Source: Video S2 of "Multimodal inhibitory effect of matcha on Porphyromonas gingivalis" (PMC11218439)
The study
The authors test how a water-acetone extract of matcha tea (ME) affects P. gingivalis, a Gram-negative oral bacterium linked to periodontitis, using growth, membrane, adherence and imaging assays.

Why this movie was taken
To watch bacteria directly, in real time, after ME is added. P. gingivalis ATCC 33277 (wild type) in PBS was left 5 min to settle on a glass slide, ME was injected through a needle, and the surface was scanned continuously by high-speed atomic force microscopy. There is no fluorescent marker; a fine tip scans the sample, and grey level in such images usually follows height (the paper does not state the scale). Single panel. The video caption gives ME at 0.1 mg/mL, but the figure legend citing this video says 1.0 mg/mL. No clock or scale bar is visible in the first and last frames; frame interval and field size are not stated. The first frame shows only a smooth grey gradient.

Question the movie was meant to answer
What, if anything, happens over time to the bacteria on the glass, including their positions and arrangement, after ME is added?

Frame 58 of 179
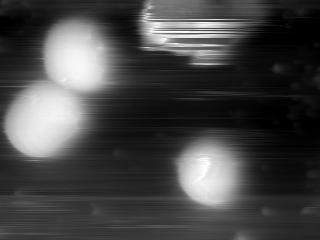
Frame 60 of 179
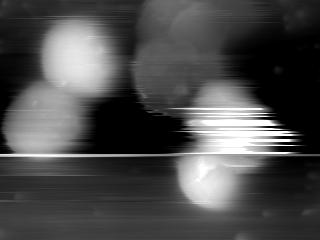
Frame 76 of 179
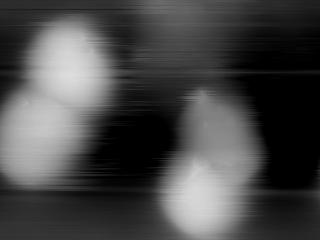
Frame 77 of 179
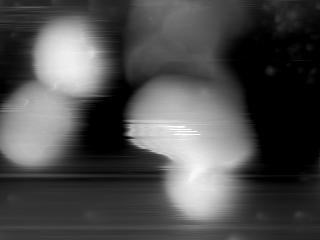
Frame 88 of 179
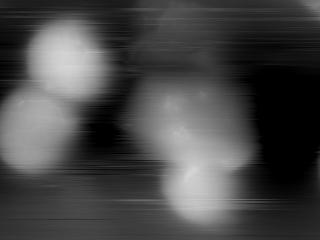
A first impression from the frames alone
Each major arrival coincides with recovery from a blurred-tip episode. Seen: cells broaden and blur around 51-56, 72-76 and 87-92. Outlines are crisp again at 58, 77 and 93. These are the scans in which a large streaked body, a new cell-like body and a tall mass appear; 76-77 and 92-93 are consecutive scans. The notes treat fouling and recruitment as separate. Inference: the tip may pick up sticky cells or extract material, image with it attached, then release it on the cells. The aggregate would then be partly built by the probe. Alternatively, an arriving body could knock off unrelated fouling, or extract could make tip, cells and debris sticky together. This bears directly on whether the movie shows spontaneous aggregation.

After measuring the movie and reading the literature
Microscope tip may have helped build bacterial clump
In a movie said to show bacteria clumping after matcha extract, three of seven new bodies first appear just as the scanning probe recovers from a long blunt spell, so the probe may have carried or dropped part of the clump, although this was not seen directly.

Against the claim first: of seven new bodies counted by eye, four (59-61, 83-84, 96 and 102) appear without recovery from a long blunt spell, and no record of the cantilever or optical view of the tip exists. So the cause cannot be shown from this movie.

The movie is meant to show Porphyromonas gingivalis clumping after matcha extract. Three settled cells are scanned, then large bodies appear among them. The paper says these cells migrated from another area. Did they come by themselves?

The probe clearly changes. The upper-left cell measures about 60 px across until frame 48, about 90 px in 52-56, 65 px in 57-71, 77-85 px in 72-76, 66-70 px in 77-86 and about 90 px in 89-92. Such changes begin partway down a frame, and dilation by a blunt tip fits them better than smoothing in all three episodes.

All three long episodes end as a large new body appears (57, 77, 93). A blunt tip would not have hidden these bodies: the preceding scans should read 185-255 grey levels there and read 9-56. In two of three the body sits where the tip was at the event: the last line of frame 56, and row 161 of frame 93. For the third, position cannot be tested. A fourth, brief disturbance in frame 99 recovers without a new body. With it, three of four match, and circular-shift P is 0.009-0.047 depending on tolerance. The events were chosen after the fact.

One further event suggests that tip events can remove material. A body at lower left in 96-99 is gone in frame 100, directly after the frame-99 event line, while the reference cell in the same rows is unchanged. This is one case, and removal by the tip is inferred.

I favour material riding on the tip and being shed onto the cells, about 50%, for at most three of seven bodies. The main rival, about 30%, is a body drifting in, striking the tip and cleaning it. Operator re-approach is also possible.

Figs 1 and 2 and the supplement legends were checked. Fig 2B shows arrivals but none of the strongly blunt scans; Fig 1C has a vehicle strip, but not for aggregation. Tube turbidity, flow cytometry and fimbrial mutants support bulk aggregation without this movie. Video S1 has no such events and is no test. Displacement of cells by the tip is a known hazard (PMC8066395). This is a probable instrument artefact, useful as a caution about one published panel.

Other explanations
(1) A body arrives by itself from the liquid, strikes the tip and knocks off unrelated fouling, about 30%. For: tube and flow-cytometry aggregation and 4 of 7 arrivals without recovery. Against: 3 of 3 sustained recoveries need such an impact.
(2) Operator re-approach or a setting change frees or drags in material, about 12%. For: full-width lines at event rows; the operator does zoom at 134. Against: no field shift at 57, 77 or 93. No log to test it.
(3) Chance alignment, about 5%: P 0.009-0.047, post hoc, 3 events.
(4) Bodies present earlier but hidden by the blunt tip, about 2%: contradicted in 3 of 3 by forward dilation.
(5) Display scaling or compression, about 1%: widths, not only brightness, change, and begin mid-frame.

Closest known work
Nearest opened: PMC8066395, HS-AFM immobilisation; states that the tip can displace or dislodge cells of height comparable to the tip. Same hazard; differs in organism (microalgae) and shows no pick-up and deposit sequence. What is left as new is only the instance: blunt-tip recovery timed to arrivals in this published movie.
PMC11218439 (opened): same movie, reads arrivals as migrating cells.
PMC9161081 and PMC8538566 (passages read): same BIXAM method on P. gingivalis with other extracts; report vesicles, blebs or lysis, not probe-carried aggregates.
PMC12527287 and PMC3835868 (search listing only): tip-induced dilation in liquid AFM; deliberate particle pick-up by a tip.
Nine searches found no paper documenting this in a bacterial aggregation movie; the index is limited to open papers.

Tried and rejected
Smoothing instead of dilation: fitted worse in 3 of 3. Hidden earlier arrival: contradicted in 3 of 3. Lost-object test at the start of episodes: unreliable, as rescaling gives false losses. Automatic arrival detector: also fires on blur onset, zoom and contrast changes, so arrivals are counted by eye. Row jumps and particle contrast are not specific. Widths from frame 93 in a check and rows 50-60 in a check lock onto the merged mass. They are invalid; the free left edge in a check was used (14-15 px in 94-132 v 21-25 in 90-92, so no further long blunt episode before 134). Earlier P values omitted the frame-99 and 134 recoveries; a check includes them.

